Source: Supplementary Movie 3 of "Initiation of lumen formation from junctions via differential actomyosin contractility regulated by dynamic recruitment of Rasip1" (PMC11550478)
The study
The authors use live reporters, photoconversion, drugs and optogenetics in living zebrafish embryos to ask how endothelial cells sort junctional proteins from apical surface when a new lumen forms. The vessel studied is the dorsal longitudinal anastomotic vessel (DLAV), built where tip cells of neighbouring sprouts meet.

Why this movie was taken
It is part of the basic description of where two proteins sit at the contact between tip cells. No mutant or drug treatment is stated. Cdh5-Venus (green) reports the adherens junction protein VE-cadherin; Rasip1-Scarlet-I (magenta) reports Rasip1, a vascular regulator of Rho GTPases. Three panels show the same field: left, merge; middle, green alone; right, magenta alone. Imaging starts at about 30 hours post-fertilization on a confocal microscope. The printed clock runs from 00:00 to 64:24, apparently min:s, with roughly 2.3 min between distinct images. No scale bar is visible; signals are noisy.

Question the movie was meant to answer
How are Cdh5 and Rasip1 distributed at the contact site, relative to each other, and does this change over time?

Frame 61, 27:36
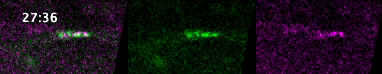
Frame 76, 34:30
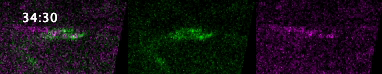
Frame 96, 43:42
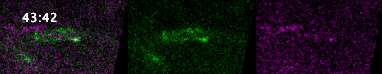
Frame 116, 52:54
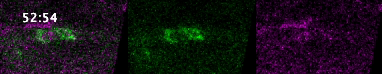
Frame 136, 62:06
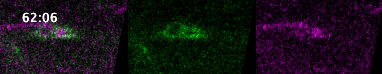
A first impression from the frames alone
Rasip1 changes from tracking Cdh5 to occupying Cdh5-poor parts of the same contact, and the change begins before a clear hole exists. Seen: until 27:36 Rasip1 foci lie mostly on the Cdh5 bar. At 29:54 and 32:12 the strongest foci sit beside the brightest Cdh5 or under the Cdh5 arch. At 50:36-52:54 and 57:30-62:06 Rasip1 lies mainly in weak-Cdh5 zones. Established: fixed-embryo work describes Rasip1 on junctional patches and then inside the ring. Inference: Rasip1 may uncouple from the cadherin complex first, so it could mark or prepare the future apical membrane before VE-cadherin is cleared from it. The sorting is reversible here: at 43:42 the clear focus is back on the Cdh5 cluster.

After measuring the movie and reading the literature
Rasip1 partly separates from VE-cadherin as contact opens
At one new contact between two zebrafish vessel tip cells, Rasip1 first overlaps VE-cadherin and then partly separates from it as the contact begins to open, which is what the authors themselves report from this same movie.

What could not be shown comes first. That Rasip1 separates before a hole exists is not established, its return at 43:42 cannot be told from noise, and it does not mainly occupy cadherin-poor areas. What remains is a real fall in overlap at one contact, already reported by the authors from this movie.

When two tip cells meet in the zebrafish DLAV, VE-cadherin forms a patch that must open into a ring so that a lumen can form. Here, correlation between Rasip1 and cadherin inside the contact averages 0.64 over 13 images to 27:36 and 0.23 over the 16 that follow. Three fixed thresholds, with a neighbouring Rasip1 strand removed, agree. Rasip1 dims and the contact grows, so I simulated a Rasip1 that still followed cadherin at the measured brightness. Observed values lie below the simulated 5th percentile in 13 of 16 late images, and in 10 of 14 with a second mask. However, 7 of 13 early images also fail that second test, with a smaller mean shortfall (0.10 against 0.26). Tracking was therefore never perfect, and limited resolution of the small early patch may explain part of the change.

The timing is fragile. One mask shows a fall at 29:54-32:12 and cadherin dips from 34:30. In the other, 29:54 is still normal and 32:12 is untestable. Cadherin already arches over the Rasip1 focus at 32:12. In fixed masks Rasip1 stays brighter over cadherin-rich pixels in 16 of 16 late images, though single pockets of Rasip1 in cadherin-poor spots are visible.

The only other opened movie with this pair, Supplementary Movie 15, has one comparable contact. Images below the noise model rise from 9 of 21 to 11 of 15, with large swings.

The source paper has this result. Fig. 1E uses these frames with arrows, thresholding and diagrams. The text describes Rasip1 segregating as clusters and preceding podocalyxin. Fixed-embryo Dice scores, two further live series and three-colour imaging agree, and Fig. 9A draws segregation before ring formation. A 2021 fixed-embryo paper gave the same sequence. The thresholded panels in Fig. 1E' keep much overlap, as my measurement does, while the diagrams look cleaner.

I judge ordinary patch-to-ring sorting the main account (about 80%). Seen: reduced overlap at one contact. Untested here: uncoupling from the cadherin complex, or preparation of the apical membrane by Rasip1. Raw stacks of many contacts, with bead registration and an apical marker, would be needed.

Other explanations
(1) Unresolved geometry: the early patch is near the resolution limit, so already separate proteins look merged until the contact widens. Area rises as r falls (Spearman -0.80), and some early images already fall short of full tracking (7 of 13). Cannot be excluded; about 35-40% that it is a sizeable part (it can coexist with sorting). (2) Weaker Rasip1 signal: Rasip1 mean drops from about 22-46 to 8-24 units at 34-55 min. Rejected as the sole cause in most late images and by late recovery of brightness; about 10% as main cause. (3) Channel shift or movement between channels: best lag varies, but a frequent 1 px early dy means a small shift is not excluded; about 5%. (4) Overlap with the dorsal Rasip1 strand: the trend remains without the top rim; under 5%.

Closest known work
PMC11550478 (source, opened): same movie, same claim, same times; Fig. 9A also draws segregation before ring formation. It lacks only a continuous correlation trace. PMC8380458 (Development 2021, opened at searched passages): fixed embryos; Rasip1 absent from newest contacts, then colocalised with large patches before discernible apical compartments, then confined to the apical compartment inside the ring. Same sequence, not live. PMC4733052 (eLife 2016, abstract opening only, not opened): HEG1 anchors Rasip1 at endothelial junctions. What is left as new is only a measured, noisy and incomplete separation in the later part of this movie.

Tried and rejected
Background-shift null for r: all 13 early images exceed it; late ones are mixed. Core/rim ratio: rim dominated by blur, not used. Noise model in a fixed mask: weakens the onset claim and shows early departures; 2 late images had no clean noise patch. Cdh5/ZO1 comparison (MOESM5): right contact keeps r 0.71-0.95 during opening, but from a compressed merged panel that may inflate r, so not a firm control; the left window gave r near 1, overlaps the clock text area and was discarded. MOESM14 (Cdh5/Myl9a) and MOESM21 (listed as Movie 18) lack the Cdh5/Rasip1 pair. The first automated MOESM18 masks jump off the contact after about frame 124, so the repeat test stopped there.

